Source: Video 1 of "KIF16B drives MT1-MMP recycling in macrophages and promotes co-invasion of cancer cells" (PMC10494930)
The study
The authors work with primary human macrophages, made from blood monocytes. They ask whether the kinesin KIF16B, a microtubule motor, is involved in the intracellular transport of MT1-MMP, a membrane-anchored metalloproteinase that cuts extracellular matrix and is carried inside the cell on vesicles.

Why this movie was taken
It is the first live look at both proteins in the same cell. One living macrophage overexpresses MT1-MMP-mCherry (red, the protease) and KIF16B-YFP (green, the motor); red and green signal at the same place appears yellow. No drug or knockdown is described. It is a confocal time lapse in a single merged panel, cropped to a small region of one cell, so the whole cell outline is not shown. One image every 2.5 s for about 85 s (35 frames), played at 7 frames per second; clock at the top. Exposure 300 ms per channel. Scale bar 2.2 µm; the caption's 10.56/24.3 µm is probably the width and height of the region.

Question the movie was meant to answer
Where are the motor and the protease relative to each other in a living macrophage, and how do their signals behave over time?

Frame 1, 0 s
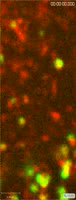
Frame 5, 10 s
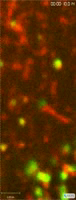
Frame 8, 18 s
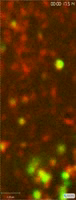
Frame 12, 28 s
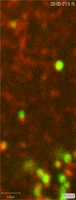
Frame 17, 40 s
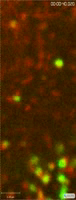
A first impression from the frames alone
An elongated endosome appears to sort slowly into a KIF16B-rich body and a departing MT1-MMP-rich element. Seen: at 0 s the structure is KIF16B-rich at one tip, double-positive along its middle and MT1-MMP-rich at the other end. At 5-10 s the MT1-MMP-rich half bends sideways. From 13 s a compact KIF16B body sits beside an MT1-MMP-rich streak, and by 23-28 s the two lie roughly 1 µm apart with little protease left on the body. The body hardly moves, so the roughly 1.2 s delay between the two images cannot produce this split. Inference: motor and protease are partitioned into separate membranes, as if cargo left a motor-retaining endosome, which is the opposite of simple co-transport. Two touching compartments drifting apart would look similar.

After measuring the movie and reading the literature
Motor-rich vesicle and protease-rich membrane come apart
Once, in one living macrophage, a motor-bright vesicle and an adjoining protease-rich membrane became separately visible about 1 µm apart within 20 seconds, but the movie cannot tell one endosome dividing from touching vesicles shifting, and both parts carried both proteins.

The test that would settle this, whether the two membranes were joined at the start, cannot be run: there is no membrane marker or z-stack. What follows rests on one event in one cell.

A structure in the crowded lower right does come apart, but the description needs corrections that weaken the sorting story. At the start motor and protease form one elongated patch, green at the lower tip and redder above. By about 20 s there is a round KIF16B body and a red element with a dim gap between them, 0.93-1.09 µm apart in frames 9-13. The body's red-to-green ratio falls from about 0.6 to 0.35, while a stationary two-colour vesicle changes far less.

Several measurements go against sorting. The body is not emptied of protease: a red maximum stays on it, and after allowing for overlap and fading I estimate a real loss of only 10-35%, not robustly. The outer element is not motor-free at first: at 10 s it has a strong KIF16B peak, lost as the arm reaches the frame edge. A separate KIF16B vesicle was already there at 2.5 s. The red element does not depart; it stays and fades while the body drifts, so the gap reaches 1.4-1.5 µm by frames 15-18. A red-rich neighbour at about 1 µm is common: 27 of 115 non-independent green-body observations.

The favoured explanation is mixed compartments that overlapped optically and then shifted (about 60%, inference). The companion movie with the truncated motor has one pair that touches, separates and merges optically again; it shows that such pairs occur, not that this was one. Against this reading, the red bridge is continuous until about 18 s, the body loses some red even on its far side, and modelled overlap explains only part of the loss. True fission stays at about 25%.

The source paper does not describe this event. It says motor and cargo can occupy different vesicle subdomains and shows this on giant endosomes. Its stills follow other vesicles and largely crop out this cluster; Fig S3 and Table S1 add nothing on it. Recycling endosomes touching and leaving early endosomes, tubules pinching off and MT1-MMP in recycling subdomains are known. This is one unreplicated case of a familiar kind, and it does not contradict co-transport.

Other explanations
1. Sorting and fission of one endosome into a KIF16B-retaining vacuole and an MT1-MMP-rich tubule: about 25%. FOR: unbroken red bridge in frames 3-8, then a dip; body red/green nearly halves. AGAINST: no continuity marker; arm starts KIF16B-rich; body keeps red; element does not travel away; 1 event only.
2. Subdomains of one endosome still joined by an unseen tether: about 10%. FOR: separation near 1 µm for about 12 s (frames 9-13); giant endosomes in Fig S1A show motor and protease zones. AGAINST: dips in both colours from frame 9; separation grows to 1.4-1.5 µm.
3. Mainly optical (focus, fading, clipping): about 5%. FOR: regional red falls to 0.70-0.76 by frames 11-14, clipped green. AGAINST: bead ratio changes far less and the geometry changes.
Channel delay alone cannot explain a split that lasts over 20 s with slow movement.

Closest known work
Nearest for the favoured reading: PMC10511057 (passages opened): recycling endosomes approach, touch and separate from SNX3 early endosomes without fusing. Same kind of event; different proteins and cell type.
Nearest for the rival: PMC3091875 (passages opened): recycling tubules pinch off early endosomes and leave a residual vacuole. Same kind of event; KIF16B only cited there, as far as read.
PMC6028553 (passages opened): MT1-MMP and EGFR sorted into recycling subdomains via HRS and WASH; same protease, cancer cells, no KIF16B in passages.
PMC10987540 (passages opened): Rab14-positive early-endosome buds; no KIF16B in passages.
PMC9355896 (passages opened): KIF13A with MT1-MMP vesicles and tubular signals; other motor.
PMC4021352 (opened): motors and cargo segregation in ER-to-Golgi carriers; background.
PMC10494930 (source, opened): same constructs, static subdomains.
Openings only: PMC13070254, PMC9081326, PMC7156633.
Left as new: only that such a separation was caught once, live, with KIF16B and MT1-MMP in a macrophage.

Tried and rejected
Pure blur as the whole cause of the body's red loss: synthetic overlap at 6-7 px explains little, though the extended arm makes the model approximate. Deblending: residuals about 10 grey levels, body wider than a point source, values not monotonic. Ratio tracks of cluster spots hop between neighbours; only the stationary bead and the vesicle at (22,120) are trusted, and the latter varies 0.67-0.83. Drift and duplicated frames: no duplicates (frame differences 3.6-6.3), bead wanders a few pixels. V2 tracking sometimes loses the pair or finds a false second maximum at 0.13 µm, ignored. Neighbour count in a check has no shuffled control, so it is only a base rate of ordinary proximity. An earlier draft said the two stay about 1 µm apart to 40 s; a check corrected this to 1.4-1.5 µm by frames 15-18.

